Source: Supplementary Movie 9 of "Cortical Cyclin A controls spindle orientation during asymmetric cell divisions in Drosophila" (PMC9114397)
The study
The authors film the dorsal thorax epithelium (notum) of living Drosophila pupae and ask how planar cell polarity, the cell cycle and spindle orientation are coordinated when sensory organ precursor (pI) cells divide asymmetrically within the epithelial plane.

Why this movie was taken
It follows the polarity receptor Frizzled in a dsh1 mutant pupa, 16-17 h after pupal formation; a separate movie shows Fz::GFP without the mutation. dsh1 is a missense allele of dishevelled that abrogates only its planar polarity activity. Fz::GFP is expressed under the armadillo promoter, so it is not restricted to sensory cells. H2B::RFP marks the nuclei/chromatin of sensory cells. Two panels show the same field: in the file, the colour merge (Fz::GFP green, H2B::RFP red) is on the left and a single greyscale channel, apparently Fz::GFP, on the right; the written description gives the opposite sides. Posterior is to the right. The general methods give spinning-disk z-stacks, 1 µm steps, every 3 min; the interval is not stated for this movie. No clock or scale bar is visible in the frames supplied.

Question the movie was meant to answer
How is Fz::GFP distributed in dsh1 mutant pI cells, and does this change over time?

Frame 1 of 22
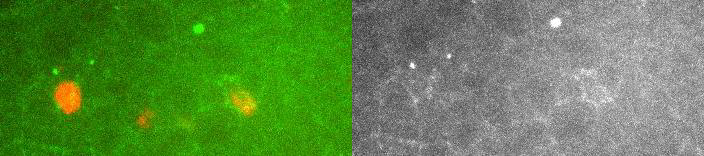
Sensory organ precursor (pI) cells sit within the notum epithelium and divide in its plane, along the anterior-posterior axis, to found a bristle organ. In normal pI cells, known from other work, Frizzled and Dishevelled gather at the posterior apical cortex while Van Gogh and Prickle occupy the anterior. The two complexes stabilise each other across cell junctions. Frizzled-Dishevelled helps anchor the spindle through Mud, and planar polarity also directs Numb to the anterior, so that one daughter inherits it. The dsh1 allele removes Dishevelled's polarity function, so this movie asks whether Frizzled can still concentrate at one side of the cell, and whether its distribution changes as the cell approaches and passes through division.

At the start, the anterior pI cell has a large, rounded nucleus filled fairly evenly with H2B::RFP, which fits interphase, probably the G2 wait before mitosis. The posterior cell's chromatin is smaller and mottled, so its stage is unclear; two fainter nuclei between them may lie deeper. Fz::GFP is barely above background, tracing thin, broken outlines around the labelled cells with no convincing posterior crescent. The signal is too weak to exclude a mild bias. The few intense puncta could be vesicles or autofluorescent material, and they are not evidence of polarity.

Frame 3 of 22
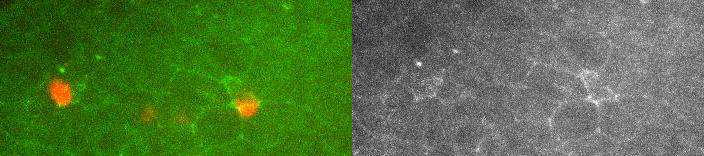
Fz::GFP is now clearer along cell-cell contacts, so Frizzled can still reach junctional membrane without Dishevelled's polarity function. What is missing is a posterior crescent. Around the posterior pI cell, the strongest signal runs along short contacts and vertices anterior to and beside its nucleus. Neighbours also express Fz::GFP, so either side of a shared contact could supply it. The anterior pI cell has only a patchy, weak outline, most of it just posterior to its nucleus; this could be a mild bias, or a small apical outline lying to one side of the nucleus. A shift in focal plane probably explains part of the gain, because contours sharpened across the field together.

Just anterior to the posterior pI cell, an unlabelled epithelial cell showed a nearly complete round Fz::GFP ring, which has since dimmed. Its round shape suggests mitotic rounding, but it has no chromatin marker to confirm this.

Neither pI cell has visibly entered division. The anterior nucleus remains filled and slightly smaller; the posterior one is rounder and brighter, which could be early condensation or simply better focus.

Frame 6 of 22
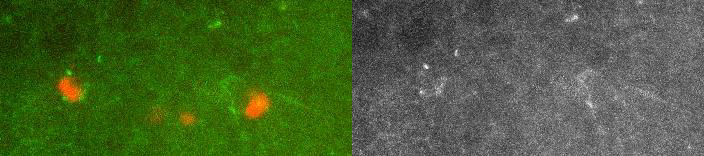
Fz::GFP has not built a posterior crescent in either pI cell, and its junctional signal has mostly weakened. Around the posterior cell, the small closed outline beside its nucleus has opened up. The anterior contact lasts longest, while the other sides fade, the reverse of the normal Frizzled bias, although the neighbour could supply that signal. A fainter contact now shows farther posterior, but it lies away from the nucleus. The round outline of the unlabelled neighbour has gone too, so focal drift or bleaching may explain much of the loss.

Beside the anterior pI nucleus, Fz::GFP persists in two small patches, the larger just posterior to the chromatin. This could be a weak bias, or membrane signal from a shrinking apical outline.

The anterior chromatin looks more irregular and oblique in the last frame, but its total H2B::RFP fell along with its area, so the nucleus is probably slipping out of focus rather than condensing. The posterior nucleus has enlarged and brightened, which argues against the early condensation suggested before. Neither has divided.

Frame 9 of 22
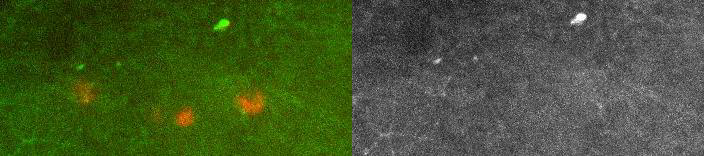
Fz::GFP still forms no posterior crescent in either pI cell. Around the anterior cell, the two patches briefly joined into a faint, incomplete contour, still strongest posteriorly, and then faded to traces. The mild posterior bias therefore was not reinforced. In normal pI cells, known from other work, Frizzled-Dishevelled complexes build on one another, and losing that feedback probably leaves such patches weak. Near the posterior cell, faint contacts persist, mostly as a broad arc anterior to its chromatin, but low signal and focus limit this reading.

The anterior nucleus dimmed and blurred rather than compacting; it has probably moved out of the best focal plane. The posterior chromatin fluctuated in brightness and then became notched and dimmer in the latest frame. This could be early mitotic rearrangement, but its size at half brightness barely changed, so loss of focus explains it at least as well. No chromatin has separated.

The bright Fz::GFP body away from both pI cells intensified abruptly, without matching junctional gain, so it says nothing about their polarity.

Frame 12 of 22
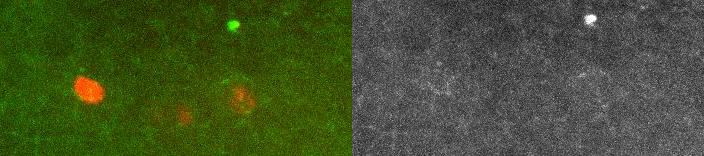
The anterior pI nucleus has probably come back into focus rather than entered mitosis visibly: its H2B::RFP brightened over one frame and then jumped to an intense, sharp-edged oblique mass, but this mass is about as large as the nucleus at the start. Its chromatin is therefore not compacted, and prophase cannot be called from it.

The posterior pI cell has become surrounded by a faint, rounded Fz::GFP contour, which suggests mitotic rounding. Its chromatin went from wedge-shaped to small and then dim and mottled while its total signal fell by more than half, so it has probably drifted out of focus and its stage remains uncertain.

Fz::GFP runs weakly around much of this contour and is clearest on the anterior-lateral side in all three frames, again without a posterior crescent. Around the anterior cell, a small posterior patch reappeared among scattered fragments, so the weak bias I described as fading does recur. It stays local and faint. In wing cells lacking Dishevelled's polarity function, Frizzled still reaches junctions and remains stable there but is spread out instead of concentrated in clusters [PMC3094756], which would fit this weak, broken outline.

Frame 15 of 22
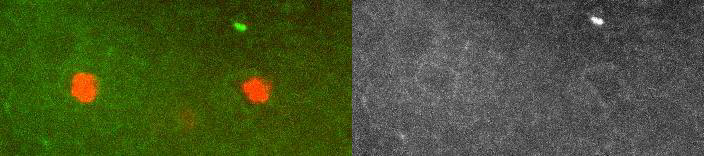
Both pI cells now look as if they are in early mitosis. The posterior cell's H2B::RFP jumped to an intense mass in one frame, then widened and became notched and lobed. The anterior chromatin stayed intense while changing from a smooth mass to a blocky one with scalloped edges. Brightness alone could be focus, but a lumpy outline in both cells together fits prophase or prometaphase better, though neither shows a metaphase plate or separated chromatin.

Around the anterior cell, the scattered Fz::GFP fragments gave way to a nearly closed contour, angular at first and then rounder, consistent with mitotic rounding. Its posterior and posterior-lateral edge was brightest for two frames and then faded, leaving only a slight excess on that side. The posterior cell keeps a faint, broken ring whose clearest part is again an anterior-lateral arc, weaker in the last frame. Frizzled thus remains at the membrane, and entry into mitosis has not drawn it to a posterior crescent, probably because dsh1 blocks the clustering that would reinforce one side. Neighbours touching the ring could still supply part of the arc.

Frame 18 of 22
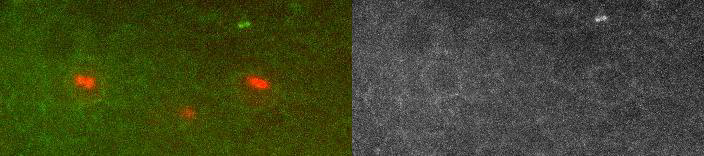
Both pI cells have moved through prometaphase and now appear to be in metaphase, which confirms the mitotic entry suggested earlier. Their condensed chromosomes first resolved into separate bodies, a bar beside a bent mass in the anterior cell and a loose ring of clumps in the posterior one. One frame later they had gathered into compact masses, and these have narrowed into short plates, as expected once spindle microtubules capture and align them. A dim H2B::RFP haze around the plates could be histone released at nuclear envelope breakdown, or out-of-focus chromatin.

Both plates lie within about 20° of the anterior-posterior axis. If they are seen edge-on, the spindles point largely across the normal division axis, as could follow from losing the Frizzled-Dishevelled-Mud cue, though they may still rotate.

Fz::GFP still forms no posterior crescent. The posterior cell keeps its anterior-lateral arc through prometaphase and into metaphase, fainter in the last frame, and the anterior cell keeps a short posterior-lateral streak. The arc's recurrence in one place makes it more than noise, but a lasting contact with a neighbour would look the same, and both rings are only just detectable.

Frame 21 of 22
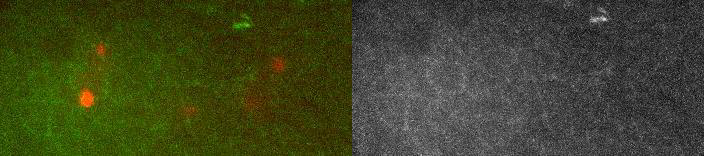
Both pI cells have divided their chromosomes across the normal anterior-posterior axis. The posterior cell went first: its plate split into two compact H2B::RFP masses within one frame, and these moved about a quarter farther apart in the next. The anterior cell held its plate one frame longer, then entered anaphase. Its two sets lie about 75° from the body axis; the posterior cell's lie obliquely, turning from about 64° to 55° as they separate. The edge-on plates therefore predicted division direction well in the anterior cell, and the posterior spindle's small turn toward the body axis did not bring it into line. In dsh1 mutants, known from other work, pI divisions are randomly oriented, and an enlarged cortical domain can still attract the centrosomes [PMC2637423], so cues other than polarised Frizzled probably set these axes.

The anterior cell's sets differ greatly in brightness, so this spindle may be tilted, with one set deeper. Both posterior sets have now dimmed, through focus loss or telophase decondensation.

Fz::GFP still formed no posterior crescent. At anaphase the posterior cell's rounded cortex showed its anterior-lateral arc again, beside the spindle rather than over one of its poles. The arc shrank to a patch roughly midway between the chromosome sets, possibly near the cleavage site, then faded. No furrow can be resolved.

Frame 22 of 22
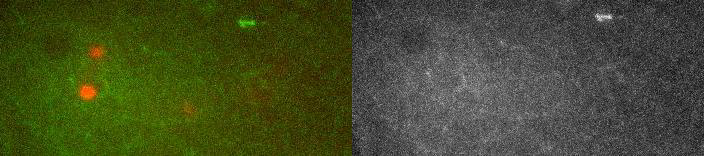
The anterior pI cell is finishing mitosis, and its daughters remain aligned about 77° from the anterior-posterior axis. Its two H2B::RFP masses have become rounder and closer in brightness, and the distance between them has shortened by about a fifth. This fits telophase, with the elongated spindle relaxing and nuclei beginning to reform, although focus or tilt could contribute. The posterior cell's sister sets have nearly vanished, so its daughters can no longer be staged.

Fz::GFP now shows small patches on both the anterior and posterior flanks of the anterior cell, roughly level with the gap between its chromatin masses. They may mark the ends of a cleavage furrow or the new daughter contact, but no furrow is resolved and neighbours could supply the signal. Neither patch forms a posterior crescent.

Across the movie, Frizzled appeared only as weak contours and patches from interphase to telophase. The most lasting feature was the faint anterior-lateral arc on the posterior cell, held from before mitosis to anaphase, on the side opposite to normal. This is consistent with dsh1 preventing stable posterior clustering, and with mitosis failing to restore it.

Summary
In normal pI cells, known from other work, Frizzled and Dishevelled concentrate at the posterior apical cortex opposite Van Gogh-Prickle, and help orient the spindle through Mud. Here dsh1 removes Dishevelled's polarity function. No clock is shown; the times assume 3-min frames. From frame 1 to about 9 (0-24 min), two pI cells were probably in G2, and Fz::GFP traced weak, broken contacts. The posterior cell's contour rounded by frame 12 (33 min), and both cells looked to be in early mitosis by frame 15 (42 min). Their chromosomes aligned into plates by frame 18 (51 min). The posterior cell separated its chromosomes first, and both had done so by frame 21 (60 min). The anterior cell divided about 75° from the anterior-posterior axis, the posterior cell obliquely, at about 55-64°. By frame 22 (63 min) the anterior cell looked telophase-like. Frizzled reached the membrane but built no posterior domain, probably because the clustering that Dishevelled supports was lost; in the wing, Frizzled is still stable at junctions without it but is dispersed [PMC3094756].

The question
The movie answers partly. Fz::GFP lay in faint, discontinuous contours and small patches, with no posterior crescent in either pI cell. Its level fell, and mitosis brought no posterior accumulation. Frames 1 and 6 show broken contacts before mitosis, frame 12 a faint rounded contour around the posterior cell, frame 18 barely detectable rings at metaphase, and frame 22 patches flanking the dividing anterior cell. Two weak asymmetries did last: an anterior-lateral arc on the posterior cell from about frame 10 to 20, and a slight posterior excess around the anterior cell in most frames. In the companion movie without dsh1, one pI cell shows a brighter outline just posterior to its nucleus before mitosis, so a similar one would probably have been noticed here; the other carries a bright arc over one end of its spindle, on the anterior-lateral side. Low signal, focal drift and bleaching limit the comparison, and neighbours also express Fz::GFP, so contact signal cannot be assigned to one cell. There are only two pI cells in each movie.

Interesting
First, the two pI cells reached metaphase together and anaphase within about one frame of each other. They could share a timing cue, or this could be chance; confidence in the timing is good, in any coupling low. Testing needs division-time differences for many neighbouring and distant pairs, in dsh1 and control.

Second, both cells divided off the normal axis, with plates already set that way by frame 18. The two pI cells in the companion Fz::GFP movie without dsh1 separated their chromosomes at about 37-39°, so the anterior dsh1 cell is clearly more deviant and the posterior one only moderately. Cell shape, tissue tension or neighbour contacts could have taken over orientation, or the remaining anterior spindle anchor could lie in a random place; divisions are randomly oriented in dsh1 [PMC2637423]. The cause is not shown. Tracking apical shape and Mud, and changing tension by laser ablation, would test this.

Third, the weak Fz::GFP asymmetries favoured opposite sides: posterior in the anterior cell, anterior-lateral in the posterior cell. The latter lay beside the spindle, not over a pole. Clustering might start locally without a shared direction, and without capturing the spindle. Confidence is low: the arc is real, but lasting contacts elsewhere in the field are about as one-sided. Mosaic expression of Fz::GFP in single pI cells, with a membrane marker for normalisation, would show which cell owns each patch.

